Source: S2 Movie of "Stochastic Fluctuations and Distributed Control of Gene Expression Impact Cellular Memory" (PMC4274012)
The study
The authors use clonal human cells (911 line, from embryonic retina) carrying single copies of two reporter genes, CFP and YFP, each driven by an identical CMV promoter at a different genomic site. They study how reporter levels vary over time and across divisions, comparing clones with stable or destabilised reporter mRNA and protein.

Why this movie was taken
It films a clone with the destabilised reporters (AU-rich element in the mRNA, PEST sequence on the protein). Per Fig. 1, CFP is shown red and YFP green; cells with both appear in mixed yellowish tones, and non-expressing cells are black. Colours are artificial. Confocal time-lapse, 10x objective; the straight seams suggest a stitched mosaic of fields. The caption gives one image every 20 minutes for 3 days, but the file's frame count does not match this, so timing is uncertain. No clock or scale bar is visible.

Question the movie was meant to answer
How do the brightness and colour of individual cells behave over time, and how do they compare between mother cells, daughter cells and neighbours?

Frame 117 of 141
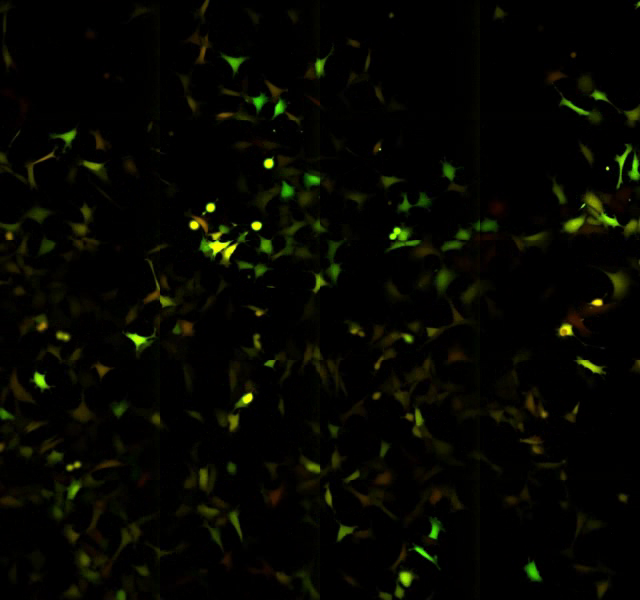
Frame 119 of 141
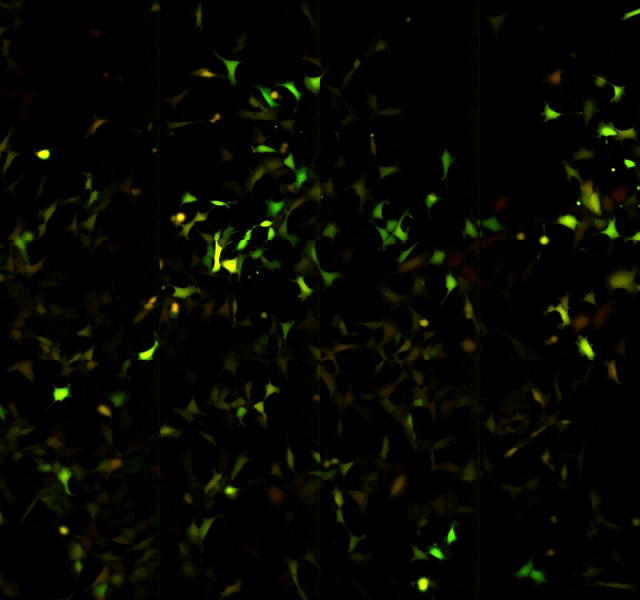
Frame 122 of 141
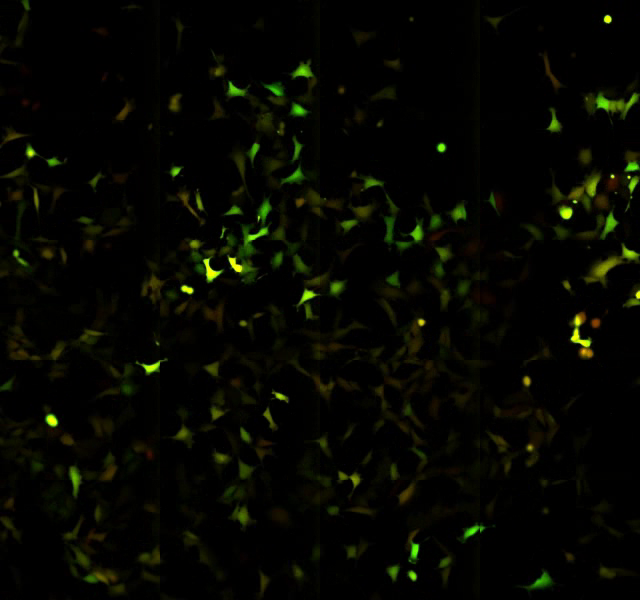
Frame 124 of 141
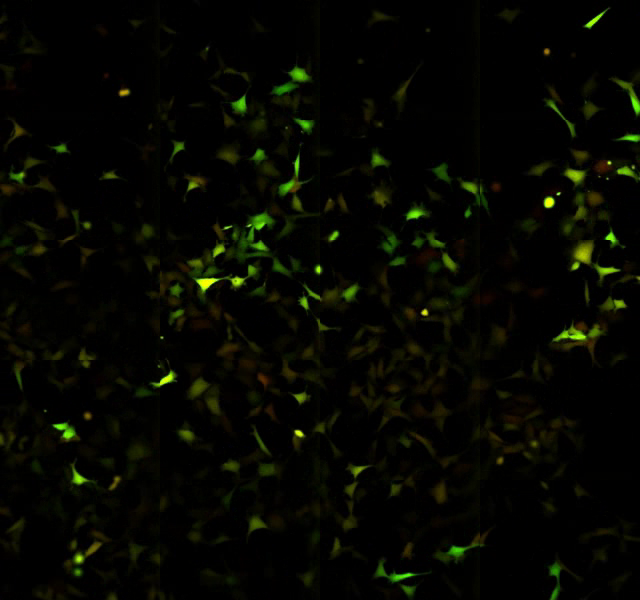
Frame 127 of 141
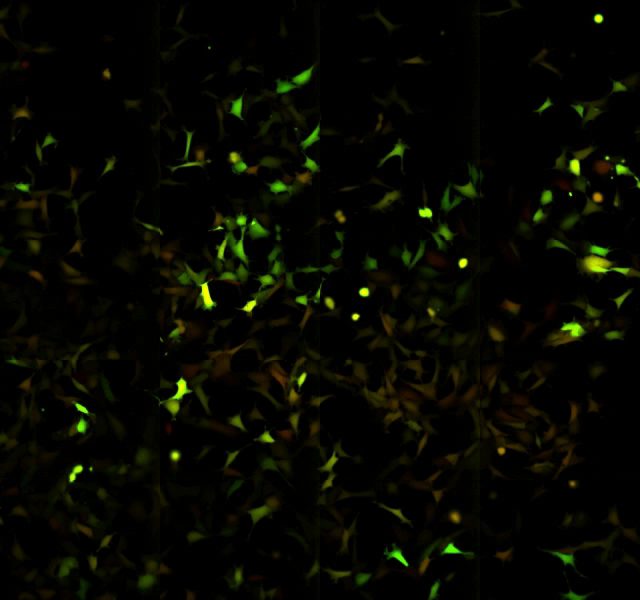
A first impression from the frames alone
Rare spread cells hold very high expression of both reporters for a long time. A few adjacent cells far outshine most neighbours in both reporters while flat, so rounding cannot explain it. They stay bright across many images, though separations and contacts leave some identities uncertain. One probably divides at 122-123 into daughters of matching balance, and the summed signal of the nearer daughter rises again. With short-lived products this needs continuing high synthesis or slowed degradation. Two loci at different sites being high together points to a cause acting on the whole cell: greater transcription capacity, viral-promoter activation by stress or NF-kB signalling, polyploidy, or weakened proteasome or AU-rich decay. The last is interesting because the cell would then be escaping the destabilisation built into the reporters.

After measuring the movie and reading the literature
One very bright cell left two bright daughters
In a human cell clone whose glowing reporter proteins are built to disappear quickly, one cell became very bright in both colours and both of its daughters stayed among the brightest 4% for most of a cell cycle, although the paper says mothers and daughters do not match and most other bright cells we could follow were less constant.

The tests that would name the cause (decay rate, nascent RNA, DNA content, stress) cannot be done on this movie, and my check of other bright cells went partly against the idea. What is left is one well-followed lineage.

The first reader's bright flat cell is real. Traced back, it is one of two daughters of a mother that brightened about four-fold from frame 77, rounded at 95 and split at 97-98 in open space. Both daughters stay in the top 4% of cells, in 27 of 27 and 28 of 28 images, at more than five times the median. One joins the cluster; the other travels about 100 pixels away, so piled-up cells cannot explain both. It divides at 137-139 into two cells that are still bright.

YFP is clipped in about half of the pixels, so its steadiness is partly artificial. CFP in the solitary daughter is almost unclipped and varies by about 10%; its total is flat to 1.3-fold until a neighbour touches it. With the paper's half-lives, a cell that stopped transcription at birth would keep 56% or 26% of its CFP over that span, depending on the uncertain clock. So synthesis probably continued, or decay slowed. That is inference, not measurement.

Against a wider claim: of 19 other bright moving cells, 9 were still in the top tenth after four images, 6 of 15 after six (4 of 15 had fallen below the median) and 2 of 5 after ten. A bright neighbour that probably divided at 122-123 gave dimmer cells. These fit the paper's picture of fluctuation. Yet memory is not absent: neighbours 25-50 pixels apart are alike in colour in 6 of 7 frames and in brightness in 7 of 7, and the tracked colour ratio still correlates at 0.59 after ten images, against 0.94 in the stable clone.

The paper states from visual inspection that mothers and daughters do not correlate. Its Fig. 9 plots a minority of slow cells, and its simulation S5 keeps chromatin open or closed for days even with unstable products, so an inherited high state is allowed by its own model. Memory seen with short-lived reporters was later measured in mouse stem cells. This is a new case of a known kind that qualifies one sentence of the paper.

Both reporters rising together in the mother hints at a whole-cell cause, but bleed-through is unknown, and high synthesis, slower decay and two open loci cannot be told apart. Escape from degradation has no specific support.

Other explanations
1. Slowed decay (weak proteasome or AU-rich decay) as main cause: about 15%. For: would raise both reporters, and the authors attribute correlated decay times to a shared pathway (Fig. 9). Against: nothing here measures decay; not separable from synthesis.
2. Other or mixed whole-cell causes as main cause (extra genome copies, stress or NF-kB action on the viral promoter): about 15%. Against polyploidy: mean intensity, not only total, is 5-9 times the median, and M and B divide into two similar cells. DNA and stress markers are not visible.
3. Brightness false (rounding, overlap, clipping, duplicates, tile seams): under 5%. A and B are flat and separate to 129; duplicates removed; seams distort only some images (e.g. B at 121).
With the main explanation (65%) these sum to about 100%.
Sub-question inside the main explanation: two loci open by chance and inherited, or one whole-cell regulator. Not separable; M's parallel rise mildly favours the latter.
Rival reading 'different cells bright briefly in turn': rejected for A and B to 129-130; fits part of the other bright cells and is not excluded for the cluster after 131.

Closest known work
PMC6418128 (opened, passages), nearest: short-lived reporters in mouse embryonic stem cells show mother-daughter and sister memory, about 50 sister pairs per line, including a single-copy pGK construct. Same: memory survives short reporter life. Left as new here: one very bright human lineage with two CMV reporters, in a movie offered as showing no memory.
PMC4274012 (source, opened): same movie, opposite statement.
PMC7224485 (opened, introductory passages): global extrinsic noise in mammalian cells; not lineage inheritance.
PMC6345792 and PMC10929117 (not opened; abstracts): theory of noise in lineage trees; transcriptional memory in the first divisions.

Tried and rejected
A 1.8-fold CFP rise in B: withdrawn, contact with a neighbour. Division of A at 122-123: not seen; C is the likelier divider. YFP steadiness: clipped. Automated fates at lags of 15 or more: too few tracks; top-5% sample of 18 looks like one object. Neighbour likeness below 25 px: split segments inflate it. CFP-YFP correlation S1 against S2: 0.13-0.18 against 0.73-0.88 but S1 gives 0.39-0.56 with another segmentation, and gain and bleed-through differ; not used. Automatic search for other bright divisions: most hits were not clear mitoses, so no sister-pair count was made.

